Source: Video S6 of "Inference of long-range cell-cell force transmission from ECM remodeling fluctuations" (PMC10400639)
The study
The authors embed living cells in 3D fibrin gels, image cells and fibres by time-lapse confocal microscopy, and combine this with computer simulations to develop a way of measuring mechanical interaction between distant cells through the matrix.

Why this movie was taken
It is an example of a pair of neighbouring mouse 3T3 fibroblasts, with no drug treatment stated, about 110 µm apart (roughly 7 cell diameters, taking 15 µm per cell). Green is GFP-actin and marks the cells. Grey is fibrin labelled with Alexa Fluor 546; its brightness is used as a proxy for fibre density. There is one panel, a side view: the image was resliced along the line joining the two cells and averaged over a slab about 15 µm thick. The vertical axis, arrow Z', is the microscope's axial direction. One frame every 15 min, clock from 0 to 255 min; imaging began about 30 min after the gel was set up. Scale bar 15 µm.

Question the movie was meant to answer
What happens, if anything, to the fibrin around and between two neighbouring fibroblasts over about four hours?

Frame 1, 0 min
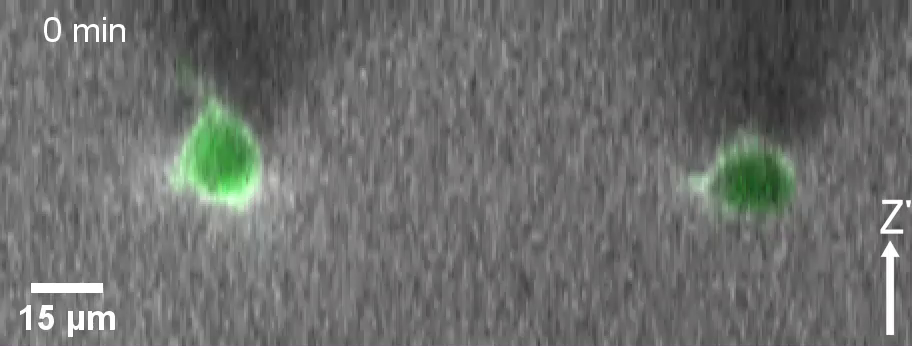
Two 3T3 fibroblasts sit in a fibrin gel, just beginning to grip it. Fibroblasts generally hold fibrin through integrins, push out actin-rich protrusions, and pull with actomyosin. Fibrin fibres stiffen under tension and buckle under compression, so a contracting cell can gather fibres around itself and transmit strain many cell diameters away. In other fibrous gels, neighbours pulling on the same fibres can build a dense, aligned band between them. The experiment asks whether that coupling develops across the roughly 110 µm here, using fibrin brightness as a proxy for density.

About 30 minutes after gel set-up, both cells are still compact and rounded, but no longer featureless. The left cell's GFP-actin fills its body, only slightly stronger along the lower edge, and short points extend upward and outward. The rounder right cell has one small protrusion facing its neighbour, though one frame cannot show that it is directed there. Fibrin within 5 µm of the left cell is already about a third brighter than in the gap, against about 15% on the right cell's neighbour side and almost nothing on its far side. The left cell has therefore probably begun recruiting fibres, although uneven gel formation around it could contribute. Between the cells fibrin is evenly speckled with no band. The dark wedges above both cells are probably optical shadows rather than fibrin loss.

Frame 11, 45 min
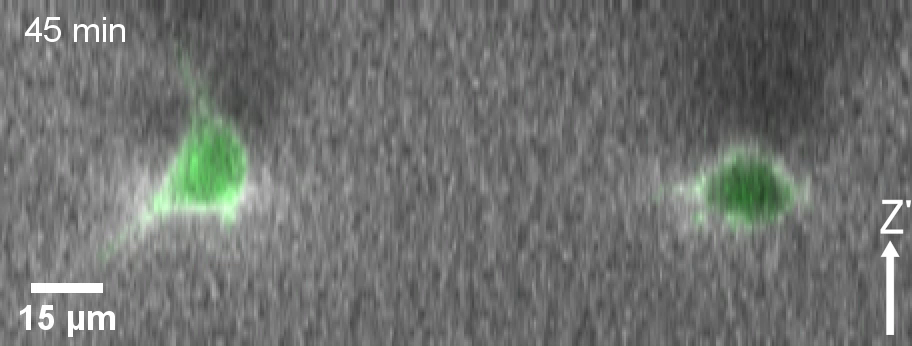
The left fibroblast is spreading into the gel and gathering fibrin where its processes emerge. It sends a process down and away from its neighbour: short at 15 min, it is about 17 µm, or a cell diameter, long by 45 min. Actin polymerisation probably drives it along the fibres. The thin upper process persists, and a second spike forms at the cell's base. Between these lower points the cell edge straightens, the shape expected when actomyosin tension is held between adhesions, though tension is not measured.

Fibrin brightens beside the base of the long process and on the opposite lower flank, rising from about a third to nearly half above the gap level within 5 µm of the cell. The brightening also lies outside the GFP-actin, so it is matrix rather than membrane, and the cell is probably reeling in fibres as it spreads. The right cell lags. Its neighbour-facing protrusion lengthens and fibrin there reaches about 25–30% above the gap, but a point and a trace of brighter fibrin also emerge on its far side, which weakens any case for directed growth. No band crosses the gap, so remodelling is still local to each cell.

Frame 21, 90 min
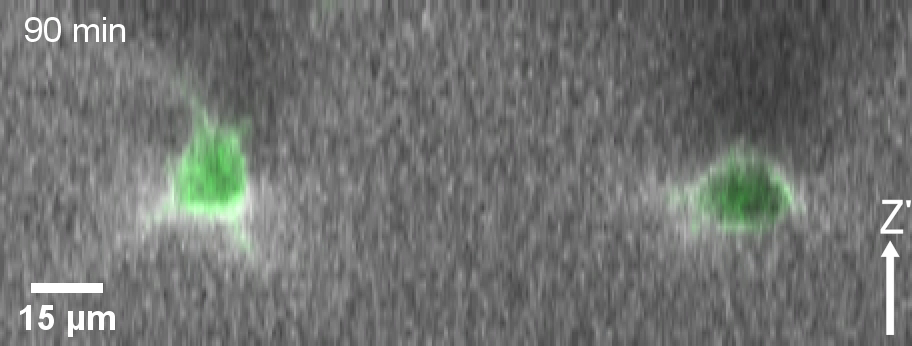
The left fibroblast is swapping protrusions rather than elongating steadily, while fibrin stays gathered around its base. The long process pointing away from its neighbour shortens sharply by 60 min to a thick, actin-rich stub, then thins. Over the same 15 min, the basal spike on the neighbour's side extends to nearly a cell diameter, holds through 75 min and is shorter by 90 min. Actin polymerisation probably drives extension, and actomyosin pulling or failed adhesion the withdrawal, although a process could also swing out of the slab.

A diffuse fibrin halo remains beside the shortened process and on the opposite flank, beyond the GFP-actin, which favours fibres drawn in by pulling. It is little brighter than at 45 min, so most of this recruitment was early. The right cell catches up. It keeps short side points, and its neighbour-side halo reaches 30–40% above the gap level by 75 min, tapering over 15–20 µm. A thinner fibrin edge also forms along its far flank, so its recruitment is two-sided but deeper toward its neighbour. The gap still shows no band, so any mechanical coupling is not yet visible as densified fibrin.

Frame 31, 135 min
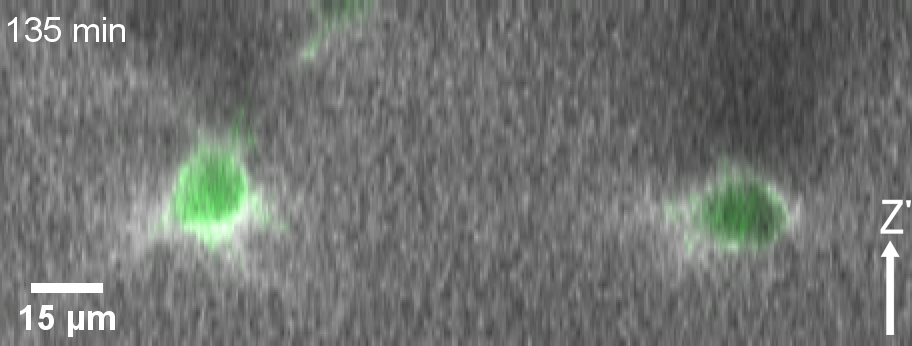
The left fibroblast keeps exchanging grips while the fibrin it has gathered persists, so the matrix now outlasts individual protrusions. Its basal spike on the neighbour's side re-extends by 105 min, is still out at 120 min, then gives way by 135 min to a shorter, more sideways process on that flank. The original upper process fades, while a new thin spike rises from the opposite upper shoulder by 135 min and the body rounds. Fibrin stays bright on both lower flanks and is brightest under the base, trailing outward along the path of the earlier, now-shortened process. That fits fibres drawn in by actomyosin pulling and kept there by remaining adhesions or entanglement.

The right cell changes little: its halo has reached a plateau, still deeper toward the neighbour than along the far flank. Both cells and the fibrin texture between them sink together by about 3.5 µm, so the gel or the stage drifted and neither cell migrated through it. A GFP-actin process, probably from a third cell, enters from above, so this pair may not be mechanically isolated. The gap still has no dense band.

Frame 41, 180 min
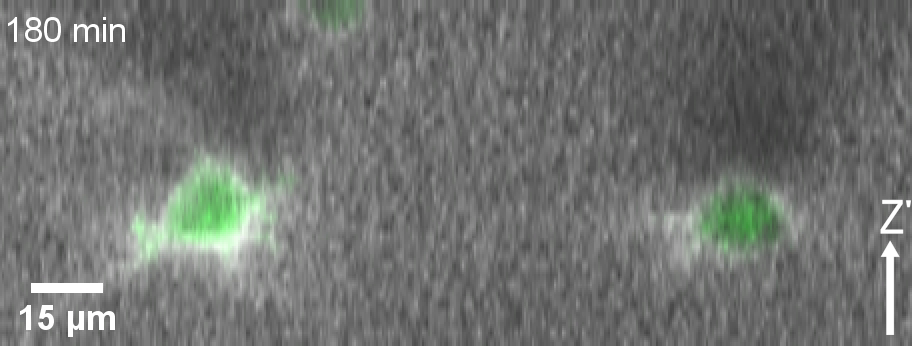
The left fibroblast is probing on both sides again, most strongly away from its neighbour along fibrin it gathered earlier. By 150 min it sends a thin process with an actin-rich tip along that trail; the tip branches by 165 min and by 180 min is joined to the body by a thicker, shorter arm. Renewed adhesion followed by actomyosin pulling would explain this, and the body broadens over a flat base. On the neighbour's side, a fine basal spike seen at 165 min is gone by 180 min, but a separate upper process about 9 µm long appears by 165 min and is branched by 180 min. Fibrin stays bright beneath that flank.

The right cell withdraws its neighbour-facing points and becomes more compact. GFP-actin gathers toward the middle of its body while the total stays nearly constant, so this is redistribution rather than new expression, probably as the cell rounds up. Fibrin stays bright on its neighbour side, with a short streak beyond the GFP-actin, which suggests fibres held by entanglement or by adhesions too faint to see. The third cell's process gives way to a rounded edge, supporting its identification as a cell. Still no dense band spans the gap.

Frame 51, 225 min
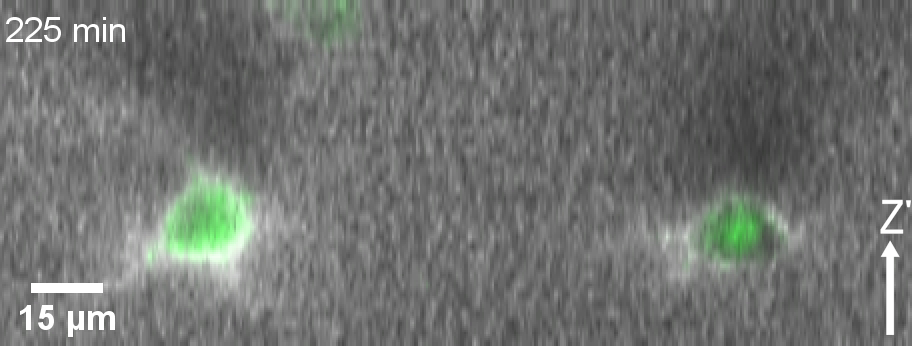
The left fibroblast pulls in its processes and becomes compact, while the fibrin it gathered stays in place. By 195 min the branched arm away from its neighbour has almost merged into the body and the neighbour-side processes are largely gone, so that renewed grip was brief. The fibrin trail beyond the lost arm remains bright through 210 min with little GFP-actin in it, strong evidence that this is matrix rather than membrane. Entanglement or faint remaining adhesions could hold it. A basal stub persists to 210 min and then flattens against the body, leaving fibrin below it, as a small actin-rich point reappears on the away side.

The right cell's actin is collapsing inward. GFP-actin condenses into a bright central focus, roughly twice its intensity at 135 min, while the area it fills shrinks by about a third and the total barely changes. The fibrin-free cavity around the cell changes little, so actin is withdrawing from the cavity's far, lower corner, where a dark pocket begins to show. Rounding and retraction are the likeliest causes; declining cell health cannot be excluded. Fibrin stays bright on the neighbour side and along the far flank. The gap still has no dense band, which does not exclude weaker strain.

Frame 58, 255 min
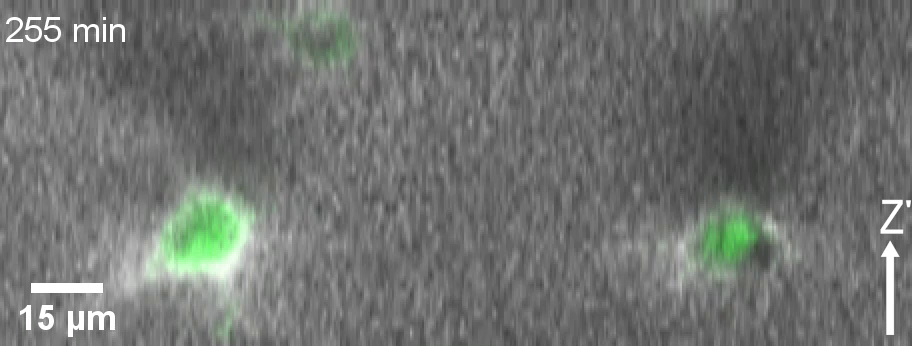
The left fibroblast starts another round of probing from its compact state, reusing fibrin-rich sites. By 240 min it has extended an actin-tipped process along the old trail away from its neighbour, a basal spike, and a short knob on the neighbour's side. By 255 min the first is a stub and the knob is nearly gone, while the basal spike reaches about 13 µm down as a thin strand with an actin-rich tip. Actin polymerisation probably drives each extension, with only some gripping long enough to pull. Fibrin remains dense under the base and along the trail.

The right cell keeps fibrin on its neighbour side and along its far flank, but its condensed actin has now pulled clear of the far edge, leaving a distinct dark pocket between them. The pocket lies inside the fibrin-free space that GFP-actin filled earlier, so the actin has left and the fibrin has not moved out. It could be cytoplasm or a bleb poor in actin, or an emptied space that the surrounding matrix has not closed.

After four hours, densification remains local to each cell, with no continuous band between them, though slab averaging could hide a few aligned fibres.

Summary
Fibroblasts generally remodel fibrin by extending actin-rich protrusions, gripping fibres through integrins and pulling with actomyosin; here, GFP-actin and fibrin brightness show only the protrusions and the accumulated matrix. At 0 min both cells are compact, with fibrin already about a third brighter against the left cell. By 45 min the left cell has a 17 µm process and its nearby fibrin is nearly half brighter than the gap, close to its final level. From 60 to 180 min it repeatedly extends and withdraws processes on both flanks, yet fibrin stays dense there. By 225 min the left cell is compact, but the fibrin trail beyond its lost arm remains. At 240–255 min it probes again along that trail and downward. The right cell protrudes less and builds its halo more slowly, by about 75–90 min, deeper toward its neighbour but also along its far flank. After 135 min its GFP-actin condenses into a central focus without a change in total, while the fibrin around it stays. Fibrin accumulation therefore outlasts individual protrusions, probably through entanglement, persistent adhesions or both. The gel and both cells sink together by about 12 µm, so the cell bodies hardly migrate.

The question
Each fibroblast gathers fibrin around itself over four hours, but no continuous dense band forms between them. Local gathering is clear by 45 min around the left cell and by 75–90 min around the right; both halos then plateau and persist to 255 min. Fibrin in the mid-gap on the line between the cells stays within about 4% of the gap above and below it throughout, with no rising trend. By a comparable measure, the companion pair 117 µm apart (Video S4) builds a band about twice its background by 255 min, so a band of that kind would have been seen here. The movie answers the question partly: local densification is clear and a strong band is excluded, whereas weak strain, alignment or coupled density fluctuations cannot be judged by eye. One slab-averaged pair also lacks a control for contractility.

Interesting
First, fibrin remains gathered after the left cell's arm withdraws (195–225 min), and a new process follows that trail by 240 min. The matrix may act as a short-term memory guiding later probing. Persistence is well supported; guidance is a guess. Endothelial cells in fibrin recruit matrix within an hour, reach a plateau over hours, and leave part of it in place after the cells are lysed (PMC6472805). Inhibiting myosin or lysing these fibroblasts after accumulation would test whether the same holds here, and tracking many protrusions would test reuse.

Second, the right cell's halo is deeper toward its neighbour, while the left cell's is strong on both flanks and trails away. This could reflect each cell's own polarity rather than mutual attraction; the lone fibroblast in Video S3 also has a close fibrin halo, so a partner is not needed for local gathering. I am moderately sure of the asymmetry, not its cause. Comparing many pairs with isolated cells would test it.

Third, the right cell's actin draws into a bright focus from about 150 min and leaves a dark pocket, clear by 240–255 min, inside the fibrin-free space it once filled. Actin-poor cytoplasm, a bleb or a space left by retraction would all fit, and declining cell health is possible. The redistribution is clear, the pocket's identity uncertain; a membrane dye, viability marker and unaveraged sections would distinguish these.

